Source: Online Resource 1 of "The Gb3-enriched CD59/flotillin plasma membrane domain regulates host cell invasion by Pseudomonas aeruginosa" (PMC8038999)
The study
The authors use the human lung epithelial cell line H1299 to study how LecA, a lectin of the bacterium Pseudomonas aeruginosa that binds the glycosphingolipid Gb3 on the outer face of the host plasma membrane, affects the membrane and bacterial entry.

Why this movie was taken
It follows the inner face of the membrane in living cells. Cells were transfected with PH-Akt-GFP (green), a sensor that binds the lipid PIP3, and exposed to fluorescently labelled LecA (stated concentration for stimulations 100 nM). Magenta is taken to be LecA and white to be overlap with green; the file itself has no colour key. Not every cell is transfected: the matching figure outlines two untransfected cells on the left side. Single panel, confocal, 37 °C. The printed clock runs from 00:00 to 58:48 (min:s), 36 frames, on average about 1 min 41 s apart. The exact moment of LecA addition is not stated. Scale bar 10 µm.

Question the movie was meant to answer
Does the distribution of the PIP3 sensor change after LecA is added, and if so when, and where relative to LecA?

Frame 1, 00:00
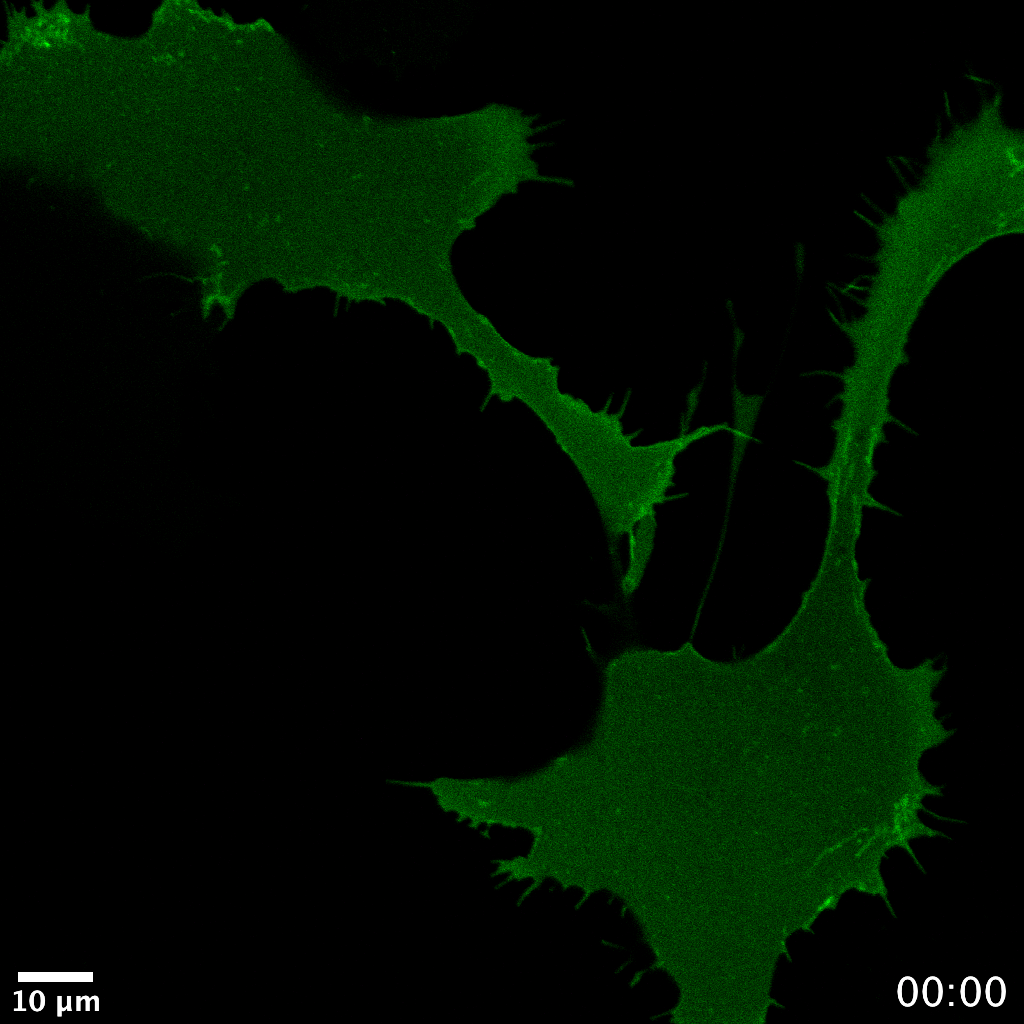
These H1299 cells are at rest with respect to the pathway under test: most of the PIP3 sensor is still free in the cytosol, filling the two transfected cells evenly, and no LecA signal is detectable on any membrane. PI3-kinase makes PIP3 on the inner leaflet by phosphorylating PI(4,5)P2, and PTEN removes it. PH-Akt-GFP shuttles between cytosol and membrane, so it gathers where PIP3 rises (this domain also binds PI(3,4)P2).

LecA binds Gb3 on the outer leaflet, and Gb3 does not span the bilayer. Any sensor recruitment would therefore mean that lectin clustering of a glycolipid is relayed across the membrane to PI3-kinase, a signal the bacterium could use to promote its uptake.

The baseline is not blank. The sensor is brighter in small ruffle-like patches at cell corners, along parts of the margin and in short streaks near one spiky edge. These probably mark local PIP3 made during ordinary protrusion, although folded or stacked membrane would also look brighter there. Numerous thin spikes, filopodia or retraction fibres, fringe the cells. The untransfected neighbours beside the upper cell carry no sensor and so remain unseen; they can later report LecA binding, but not PIP3.

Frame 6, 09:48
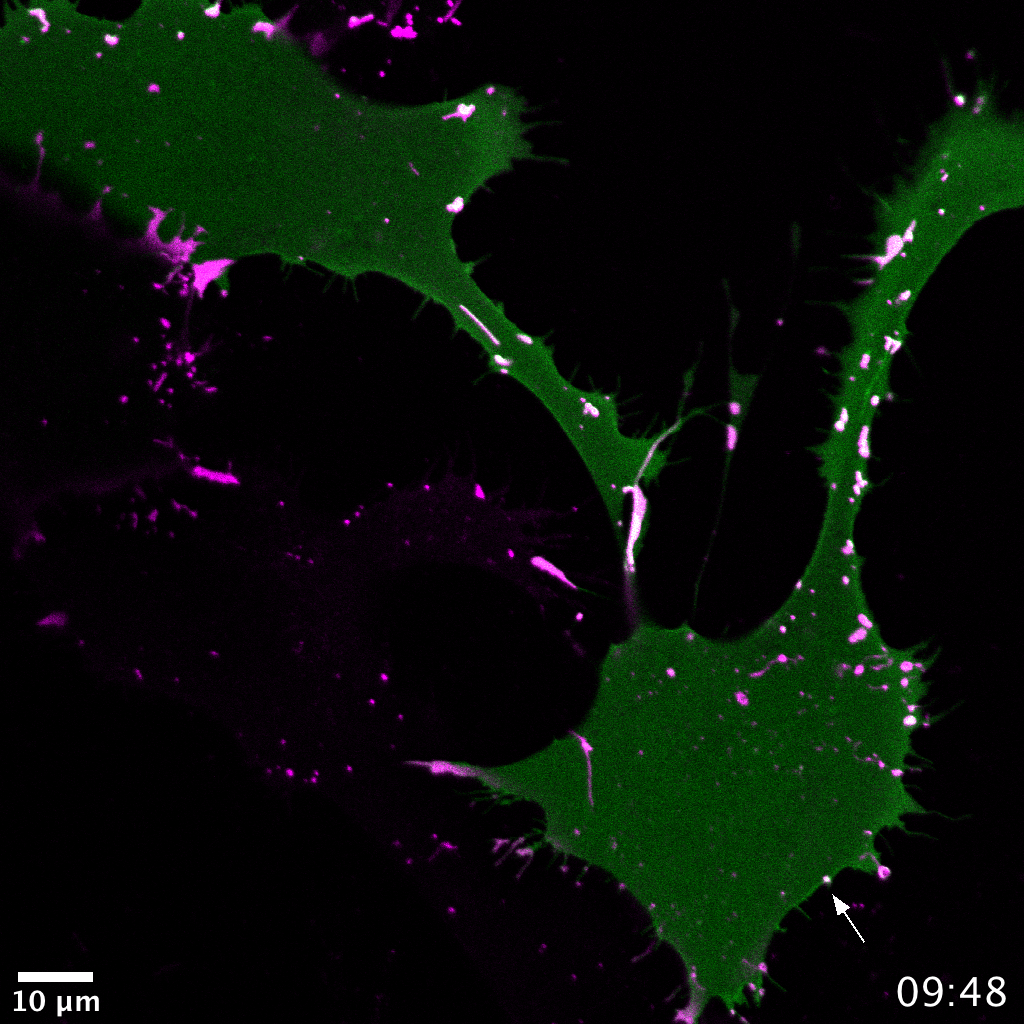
LecA has reached the cells and is gathering Gb3 into patches, and the inner leaflet appears to respond at some of them. Faint LecA spots are present by 03:16, so it arrived before then. They multiply and brighten into clusters and rods, especially along narrow processes and margins. This fits the tetravalent lectin cross-linking Gb3, with more LecA still binding.

PH-Akt-GFP overlaps LecA early on the process between the two transfected cells, then along the long arm, and from about 08:10 at the upper cell's margin beside the base of the process and at the arrowed spot on the lower cell's margin. This suggests local PIP3 production, probably by PI3-kinase. Equally bright clusters on untransfected neighbours, including a large cell now revealed between the transfected ones, show no sensor signal, which argues against bleed-through. Many clusters over the flat cell body stay LecA-dominated, so recruitment is selective; stacked membrane could still contribute.

Most baseline ruffle patches and streaks are already gone at 03:16, as LecA first appears, and little is left by 06:32. Ruffling may have subsided, the sensor redistributed or focus shifted. The lower cell also begins to draw in its tail. Plenty of sensor remains cytosolic.

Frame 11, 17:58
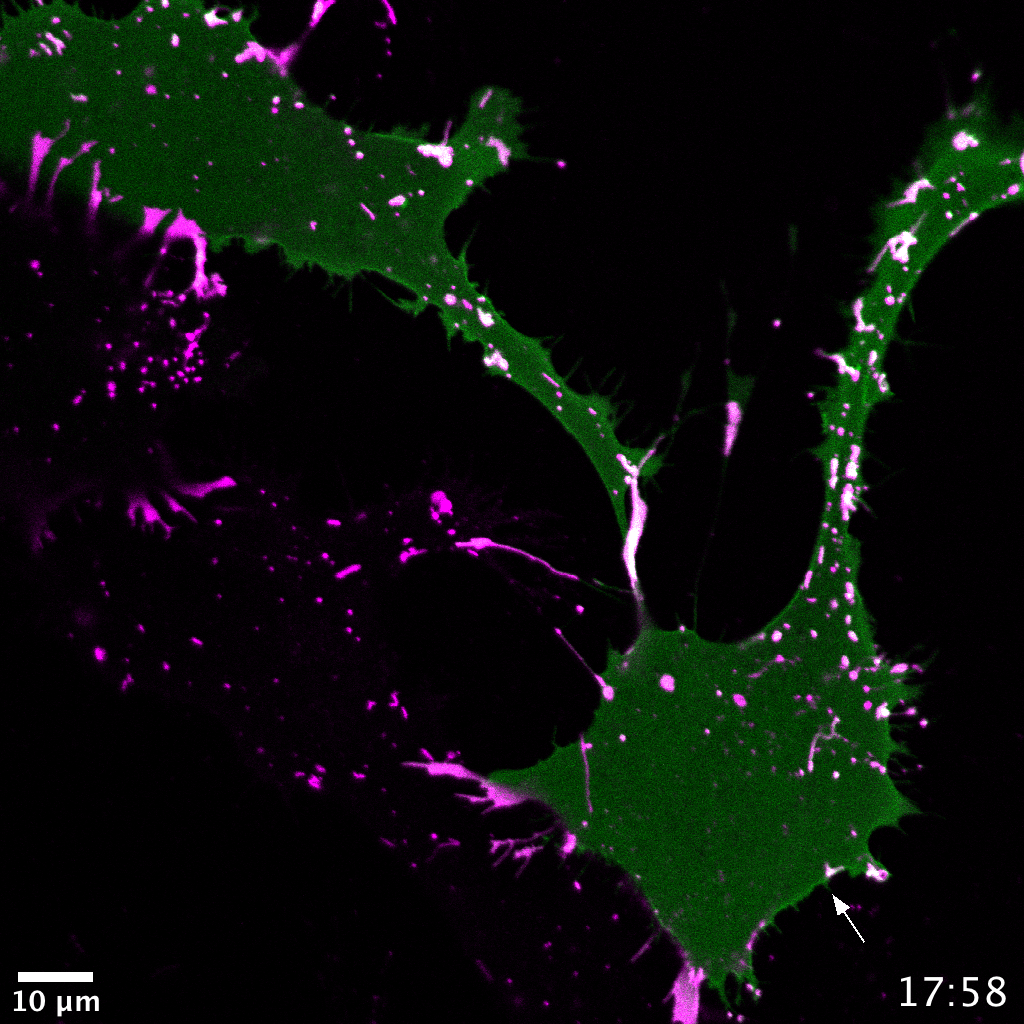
The PIP3 response is spreading and persisting alongside LecA clustering, still as local hot spots rather than a membrane-wide rise. Over the upper cell body, clearly sensor-positive LecA clusters increase about threefold, and others line most of the long arm. The arrowed margin spot grows from a dot into a rod, branched by 17:58. At the nearby corner, a LecA ring about 1.7 µm wide sits on a short stalk, and from 13:04 a separate sensor-rich LecA patch builds beside it. Continued PI3-kinase activity probably sustains these sites, though membrane folding could add signal.

The clusters also move. After 13:04 a sensor-rich cluster leaves the upper cell's margin at the base of the connecting process and lies about 5 µm inside by 17:58, with a cap of sensor on one side that holds little LecA. Early uptake would look like this, but one plane cannot show that the membrane has closed off.

Both transfected cells draw in, each losing about 8% of its visible area. Untransfected neighbours gain bright clusters without sensor, still arguing against bleed-through. Some LecA-rich threads crossing them do carry sensor, so they come at least partly from transfected cells. Much sensor remains cytosolic.

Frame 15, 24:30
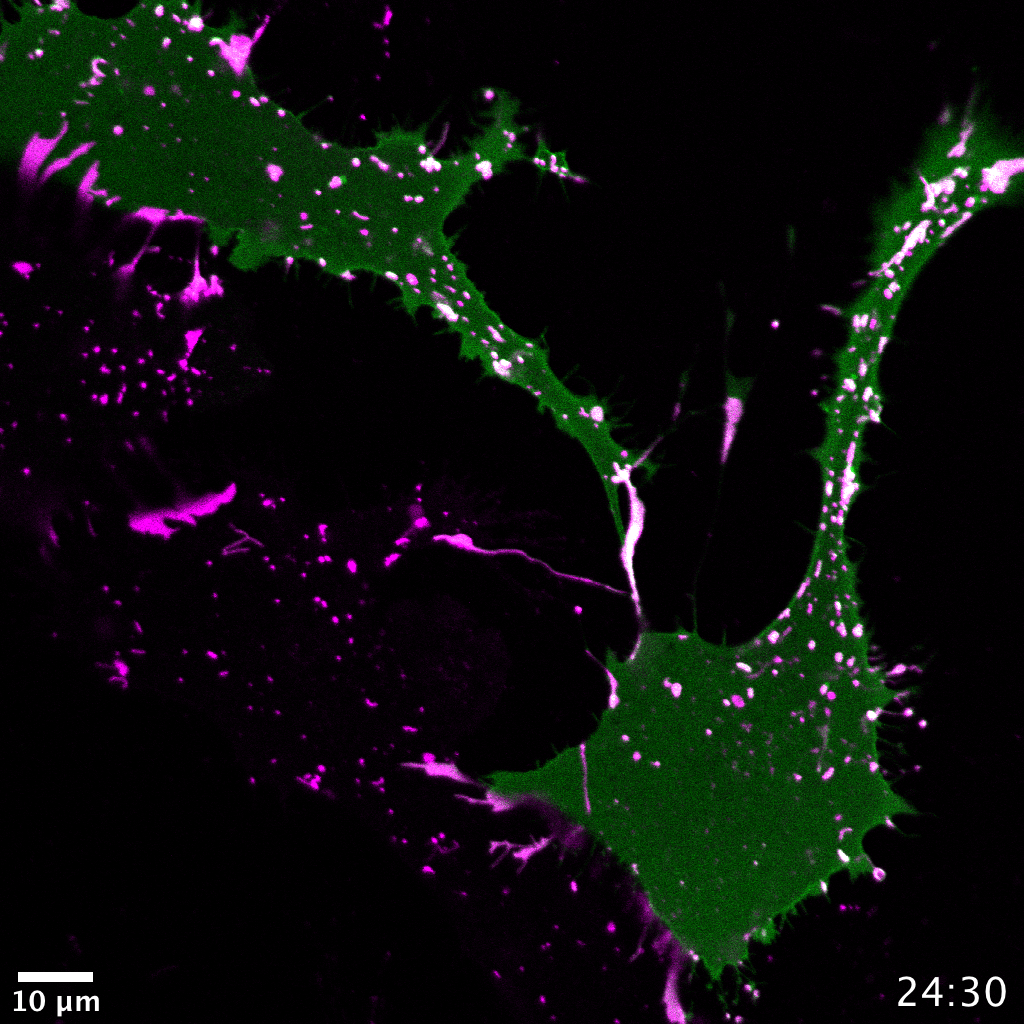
PIP3 signalling is now turning over at individual LecA sites while the response as a whole broadens. The arrowed patch rounds up by 19:36, lies just inside the margin at 21:14 and is no longer visible at 22:52; a small margin spot at 24:30 is a separate one. PTEN or other phosphatases may have removed its PIP3, or the cluster may have left the plane by uptake or unfolding. The sensor-rich patch beside the corner ring leaves a LecA-dominated blob and a sensor-rich oval, and the oval moves about 3 µm into the cell while the ring stays put. The capped cluster in the upper cell travels a further 8–9 µm inward, still with its sensor-rich cap, which bleed-through would not produce. These inward movements fit uptake.

The upper cell's side projection extends a LecA-rich tip by 19:36, which becomes a hooked, sensor-edged extension at 21:14, then a spiky remnant. PIP3 could promote such actin-driven protrusion, but folded membrane would also brighten it.

Both transfected cells keep shrinking in area, by 6–7%, and the lower one leaves fine sensor-bearing retraction fibres and a thin LecA-bearing sheet. The LecA-rich fingers of the untransfected cells merge into a broad band without sensor.

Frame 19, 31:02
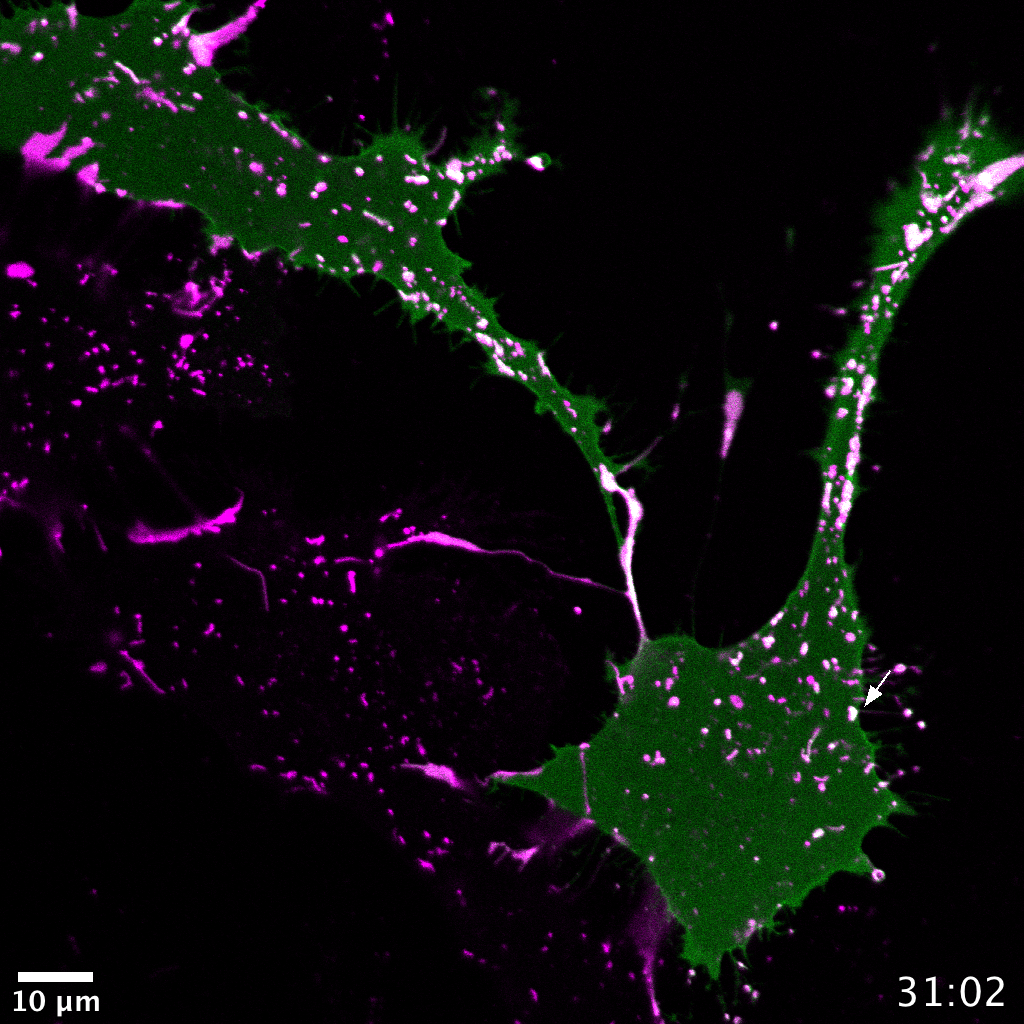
The transfected cells are still adding LecA sites that recruit the PIP3 sensor, while individual sites keep changing. Sensor-positive clusters rise by about a quarter over the upper cell body and by more than a third over the lower one. From 29:24 the arrow marks a different site, about 20 µm along the lower cell's margin from the first. This spot was already sensor-rich before the arrow appeared and stays so, so signalling there is long-lived while the first site has gone.

The sensor-rich cap on the upper cell's travelling cluster stays beside it until 29:24, about 15 minutes after the pair left the margin, and is not seen at 31:02. A pool that lasts so long and moves with its cluster fits an endosome or a deep fold better than a passing ruffle; its loss may mean lipid turnover or a shift out of plane. The upper cell's side projection shortens, leaving a LecA spot with a sensor rim.

Both cells shrink by another 8–9%. The corner ring and several LecA-rich beads remain outside the retreating margin on thin fibres, so these look like surface membrane left behind rather than uptake.

Untransfected neighbours gain LecA spots without sensor, and one loses its LecA-rich strand to the upper cell's edge. Abundant sensor remains cytosolic.

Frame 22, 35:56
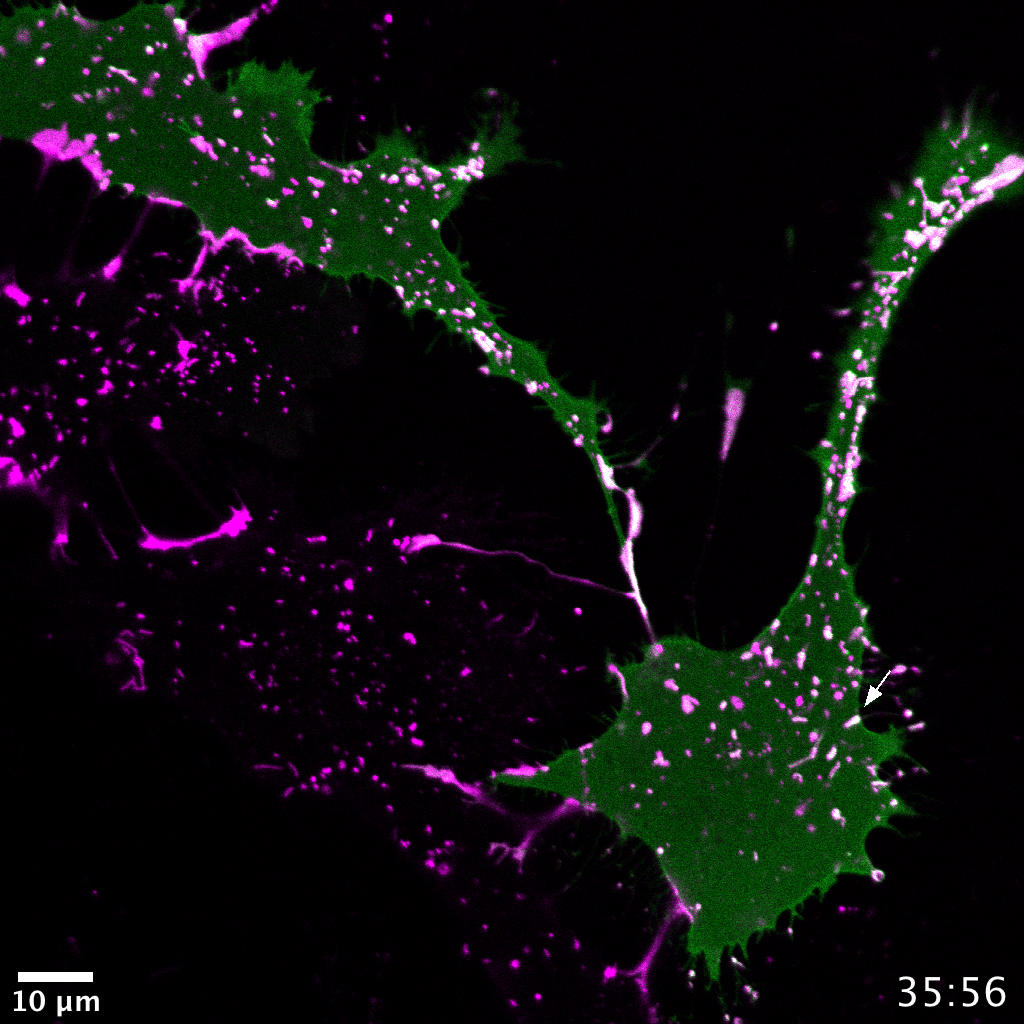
The transfected cells still add LecA sites, about 15% more over the two cell bodies, while reworking existing ones and protruding at their edges. In the upper cell body, a long rod seen at 32:40 shortens into a compact cluster by 35:56, and the sensor-rich cap returns faintly beside its travelling cluster at 32:40. In neutrophils the same kind of sensor can fade from a phagosome and return (PMC12444860), but a shift through the focal plane would look alike. The connecting process swaps some rods for rounder spots, and clusters on the long arm coarsen. Clusters coalescing, membrane folding or early uptake could all do this.

The arrowed spot stays sensor-rich and elongates into a short rod, so signalling there is probably sustained. The upper cell's rimmed spot is gone by 32:40, but the lower cell's corner ring persists.

The upper cell pushes out a broad, spiky lobe, clearest at 35:56, and the lower cell extends a smaller one near the arrow. The broad lobe carries sensor but almost no LecA, so ordinary PIP3-linked protrusion, or simply more cytosol or folded membrane there, may explain it.

Between cells, LecA-rich sheets thin into strands, probably under tension. Many carry faint sensor, so they belong at least partly to the transfected cells. A LecA band builds along the upper cell's border with sensor near or slightly above the cytosolic level, so its owner is unclear.

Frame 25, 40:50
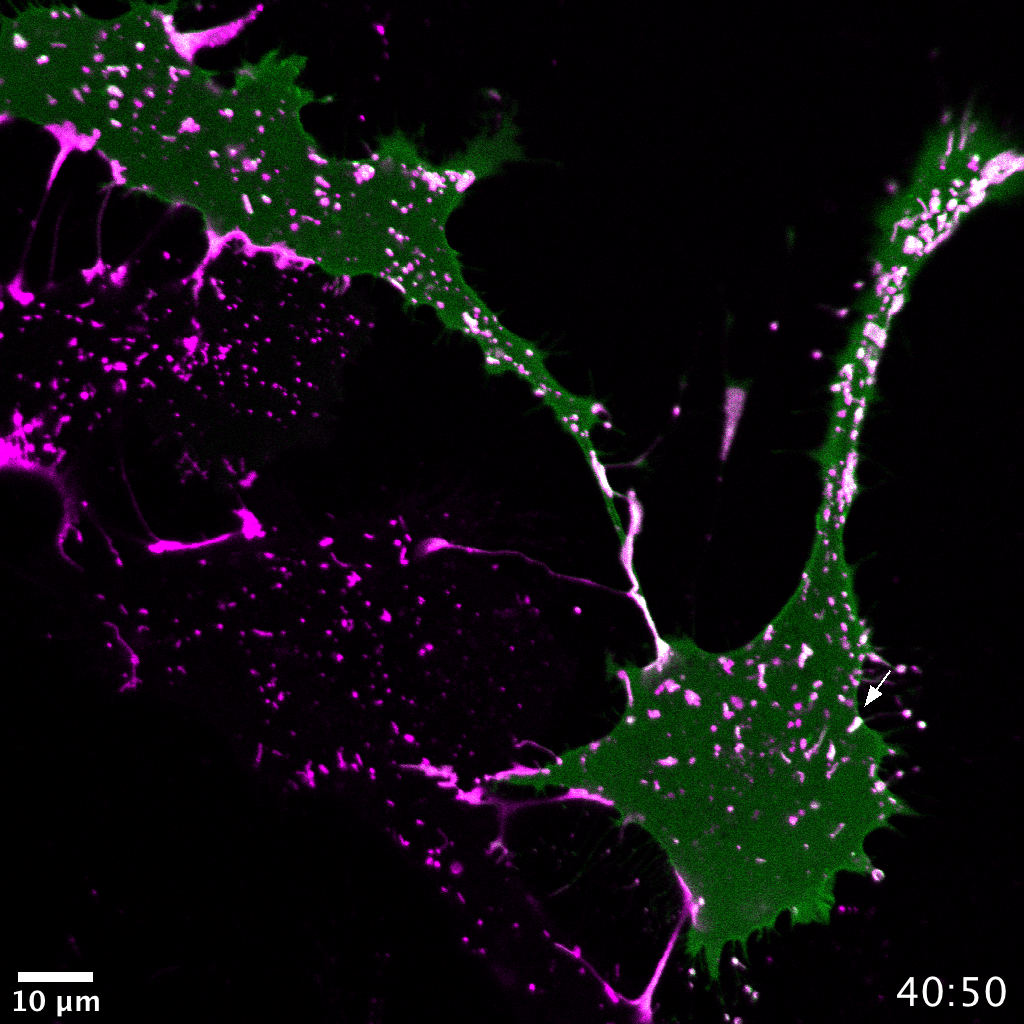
The transfected cells hold a roughly steady, patchy PIP3 response while their LecA sites keep being remodelled. The arrowed spot stays sensor-rich as a short rod throughout, and the lower cell's corner ring also persists, so these sites outlast many others. Where the connecting process meets the lower cell, a small LecA spot grows into a fan-shaped patch with strong sensor overlap, probably from new PIP3 production, although folded membrane could contribute. Elongated clusters on the long arm give way to more separate, rounded ones, consistent with membrane remodelling or early uptake.

The lower cell brightens a ruffled stretch of its far margin by 40:50 with almost no LecA, so ordinary protrusion still concentrates sensor independently of the lectin.

The upper untransfected neighbour gains many small LecA spots, which now reach toward its dim, spread edge. It shows only a trace of signal in the sensor channel, about 2% of the transfected cytosol, too little to act as a PIP3 readout. The LecA-rich strands between it and the upper cell are taut and carry faint sensor, so they are probably drawn partly from the upper cell's retreating edge.

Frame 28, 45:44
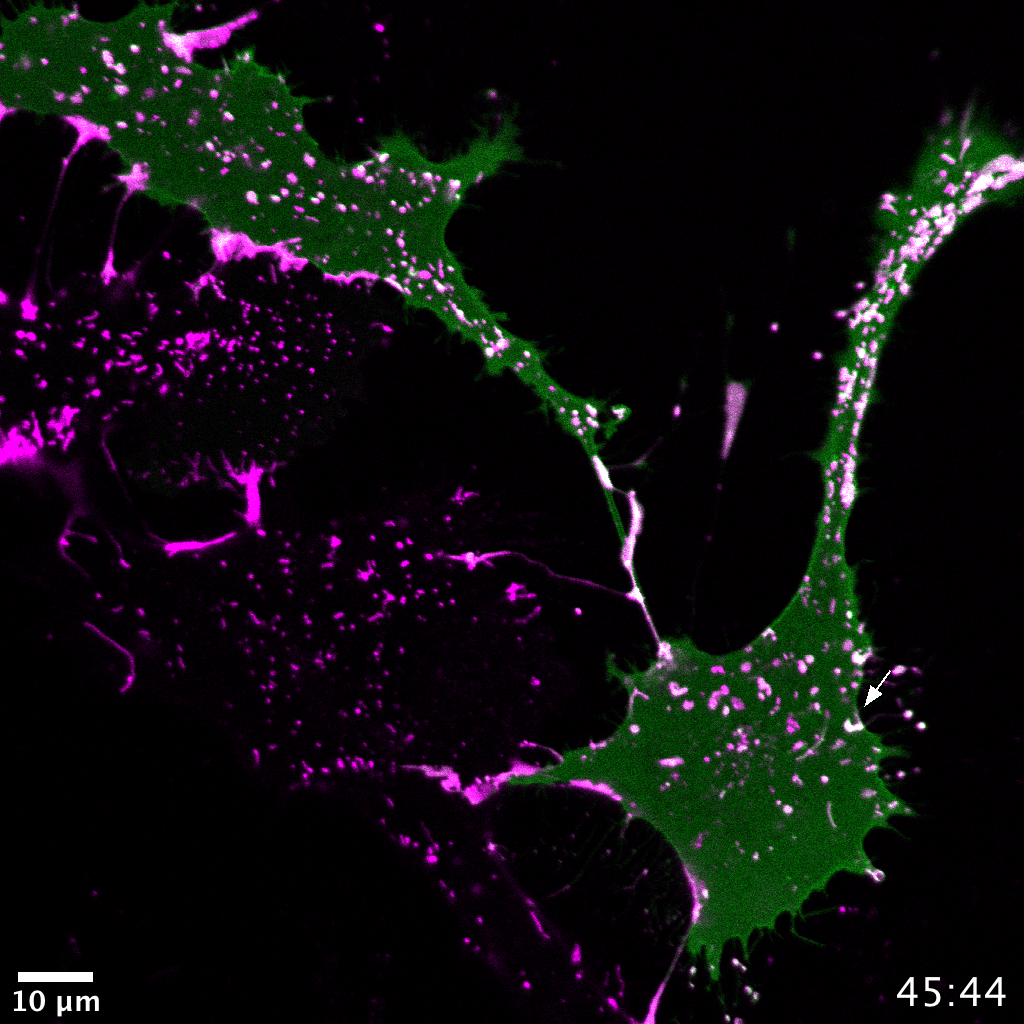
The transfected cells keep PIP3 tied to LecA sites while those sites change shape, so the response is sustained overall but turns over locally. The arrowed spot stays sensor-rich and bends from a short rod into a hook by 45:44, as curved membrane or a nascent cup might. The fan-shaped patch at the base of the connecting process instead shrinks to a smaller, more LecA-dominated cluster, so PIP3 there has probably fallen or the membrane has unfolded. Near the process's narrow end, the upper cell gathers rounded sensor-positive clusters and a small curled protrusion. Clusters crowd the long arm.

The lower cell's bright far-margin ruffle subsides, fitting transient protrusion independent of LecA.

The two untransfected neighbours join their LecA-rich membranes: fingers at the upper one's edge meet a bright knob after 44:06, forming a thick bridge by 45:44, probably through adhesion and pulling. This bridge has no detectable sensor. LecA also extends along the upper cell's border, where sensor is a little above the cytosolic level, so the band may include the upper cell's own margin as well as neighbouring membrane.

